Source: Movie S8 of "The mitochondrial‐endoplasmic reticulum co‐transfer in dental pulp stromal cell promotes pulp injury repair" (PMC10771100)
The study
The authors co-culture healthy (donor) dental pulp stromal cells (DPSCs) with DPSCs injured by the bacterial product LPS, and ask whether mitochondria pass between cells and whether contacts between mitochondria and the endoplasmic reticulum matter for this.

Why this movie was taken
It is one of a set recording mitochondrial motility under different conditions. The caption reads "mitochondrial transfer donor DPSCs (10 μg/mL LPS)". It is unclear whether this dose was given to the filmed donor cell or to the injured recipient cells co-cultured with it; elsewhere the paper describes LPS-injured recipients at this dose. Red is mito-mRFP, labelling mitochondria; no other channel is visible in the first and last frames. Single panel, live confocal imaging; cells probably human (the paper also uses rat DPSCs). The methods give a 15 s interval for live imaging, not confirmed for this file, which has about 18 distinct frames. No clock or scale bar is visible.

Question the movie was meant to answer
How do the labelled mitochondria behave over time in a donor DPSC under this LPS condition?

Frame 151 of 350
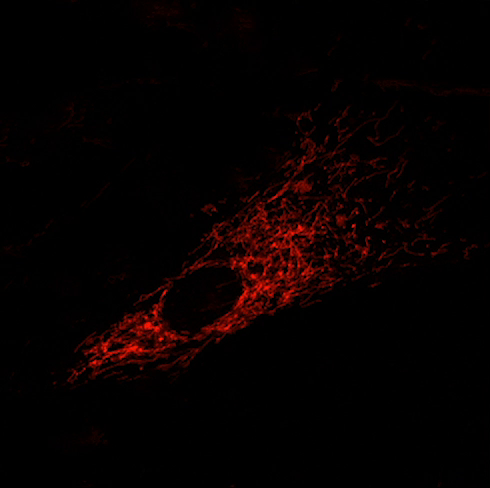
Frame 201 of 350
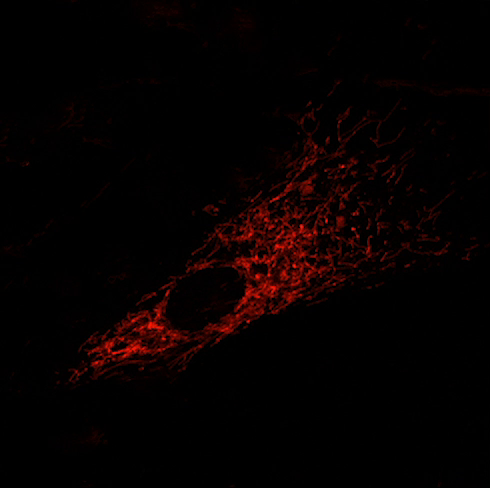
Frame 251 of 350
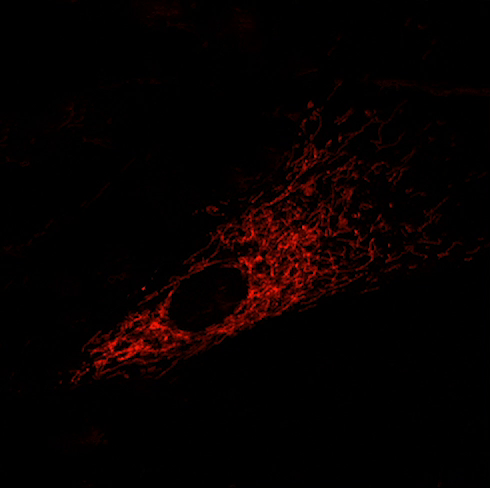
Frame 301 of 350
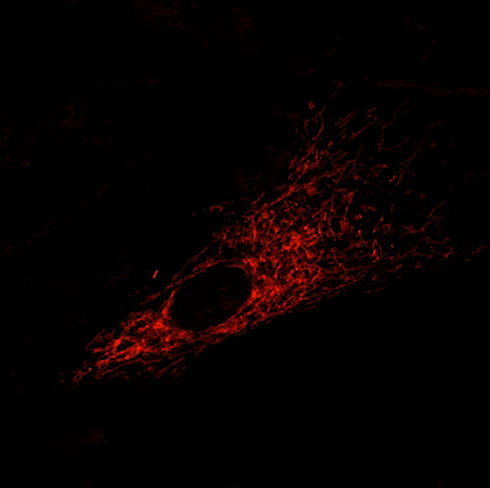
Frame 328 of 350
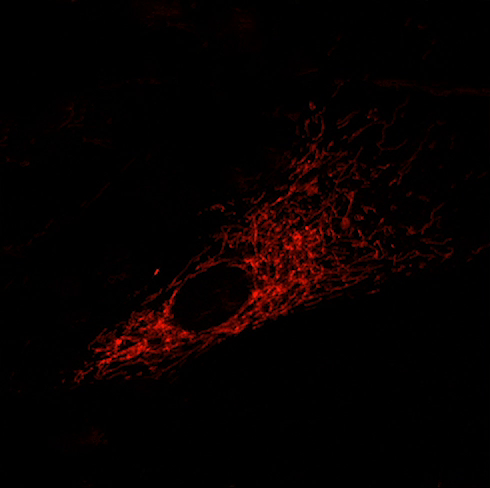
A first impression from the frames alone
Isolated bright mito-mRFP bodies appear off the cell margin and switch from a speck to a rod a short distance along the same line. Seen: nothing comparably bright is here up to 234. A compact speck is present at 251, the speck and a second body are both lit at 281, and only a rod at the second position remains from 301 to 328. The rod matches or exceeds the brightness of nearby tubules and barely moves after it appears. Fainter fragments lay slightly farther out from frame 1, so a thin process or a neighbour's edge may already have been there. Known: migrating cells can shed mitochondria in migrasomes on retraction fibres (mitocytosis), and mitochondria can enter thin protrusions or nanotubes. Inference: the nucleus advances toward the broad end while these bodies stay nearly fixed off its flank, so mitochondria in a retraction fibre or thin process are worth testing in a transfer study. Entry from above or below the focal plane, a neighbour's organelle or a drifting labelled vesicle are equally open. Departure from this cell was not seen.

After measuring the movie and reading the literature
Bright mitochondria-like specks appear beside the cell
In one dental pulp cell, two very bright specks carrying the mitochondrial label appear beside the cell late in the movie and end as one short rod, but a similar body appears beside an untreated control cell, and the movie cannot show what the specks are or whose they are.

What could not be tested comes first. There is no membrane label, z-stack or second mitochondrial marker, so the identity and owner of these bodies are open. The one test of a connecting strand that I could run failed: an apparent faint line vanished in three of four images once old fragments were masked, and in the fourth reflects separate dots.

The observation itself is real, as one event in one cell over four distinct images. Beside the nucleus a compact, very bright body lights up just outside the labelled network. In the next image a second body is lit about 19 pixels away, and then only a rod at the second place remains. The rod peaks at 215 where the flanking tubule reaches about 100. Between the last two configurations the first site loses about what the second gains, which fits a short move, but the total had nearly doubled one image before, so material also entered the plane. A dim dot hovered nearby in the two preceding images.

Two readings stay close. The first, which I put slightly ahead, is mitochondria at a thin cell edge or in a process, coming into focus. Dim fragments lie roughly in line and stay fixed while the network drifts past. The second is a labelled vesicle, debris or free mitochondrion from the medium. Its sudden entry, brightness and sharp outline fit, and about half of its whiter hue is left unexplained by video chroma loss. A neighbour's process is less likely. A whole-field refocus was not seen.

The comparison movies weaken any special meaning. The two-position switch was found in 0 of 5. However, in the untreated control S4 an isolated bright body with a short rod beside it appears within one image and stays for thirteen images. Bright bodies off the network therefore do not need LPS. With one cell per movie, no rate can be compared.

The retraction-fibre idea gains little. The first site was vacated by a tubule, but the second never held one, no departure was seen, and the nearest opened study of stromal-cell migrasomes found no mitochondria in them; endothelial migrasomes do carry them.

In the source paper, Fig 3H shows this cell without a visible rod at 03:30, and the passages and figures opened do not mention the bodies. The paper already follows mitochondria in thin processes (Fig 2D). The finding is a genuine but ordinary off-cell event, of low value without a membrane label.

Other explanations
1. Labelled vesicle, debris or free mitochondrion from the medium entering the plane or settling: about 35%. For: sudden, very bright, sharply outlined, total signal rising, dim dot just before, no continuous strand, a round bright body beside an untreated cell too. Against: rod shape in D12-D13 and rough alignment with old fixed fragments.
2. Neighbour's mitochondria in a process above or below: about 13%. For: dim labelled structures of neighbours lie near. Against: these peak at only 21-54.
3. Tubule of the main network that only changed focus: about 5%. Against: no whole-field refocus, sharpness 0.335-0.352 throughout, dark gap to the network.
4. Codec or colour artefact: about 2%. G/R is 0.19-0.22 against 0.12-0.14 elsewhere; simulated chroma loss gives 0.15 from 0.10, so it explains about half of the shift and the remainder is unexplained. This residue slightly favours autofluorescent debris (rival 1).

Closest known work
Nearest opened on the retraction-fibre idea: PMC9926842 (passages). Same: human mesenchymal stromal cells with migrasomes and retraction fibres. Differs: mitochondria reported ABSENT from them, also under oxidative stress. Left as new: nothing established; only an unmarked bright body off a pulp cell.
PMC10771100 (source, opened): mitochondria moving in thin processes of the same cell type; isolated bodies off the flank not reported.
PMC12226421 (passages): endothelial migrasomes carry mitochondria, more under AGE stress; other cell type, markers used.
PMC10472516 (passages): BMSC mitochondria reach odontoblast-like cells by nanotubes; other donor.
PMC10299354 (opened, search words gave no match, abstract only): MSC transfer by vesicles and Cx43 junctions.
PMC9446449 (not opened, listing): title says MSCs release functional mitochondria in vesicles; the debris/free-mitochondrion rival would be a case of this.
PMC9786993 (not opened, listing): review, migrasomes as carriers of damaged mitochondria.

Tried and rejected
Faint connecting line: withdrawn; it came from fragments and separate dots. First speck detector missed the known event; its zeros were discarded and a revised one finds it. 'Control hits are dimmer': withdrawn, since one S4 body is brighter than its tubules. Scan-motion artefact: edge steps of the bodies lie within the range of 268 other isolated components, so no sign of it. Whole-field refocus: not seen. Hue as proof of debris: only about half explained by chroma loss, so neither proof nor dismissal. Search for migrasomes in pulp cells gave nothing on point.

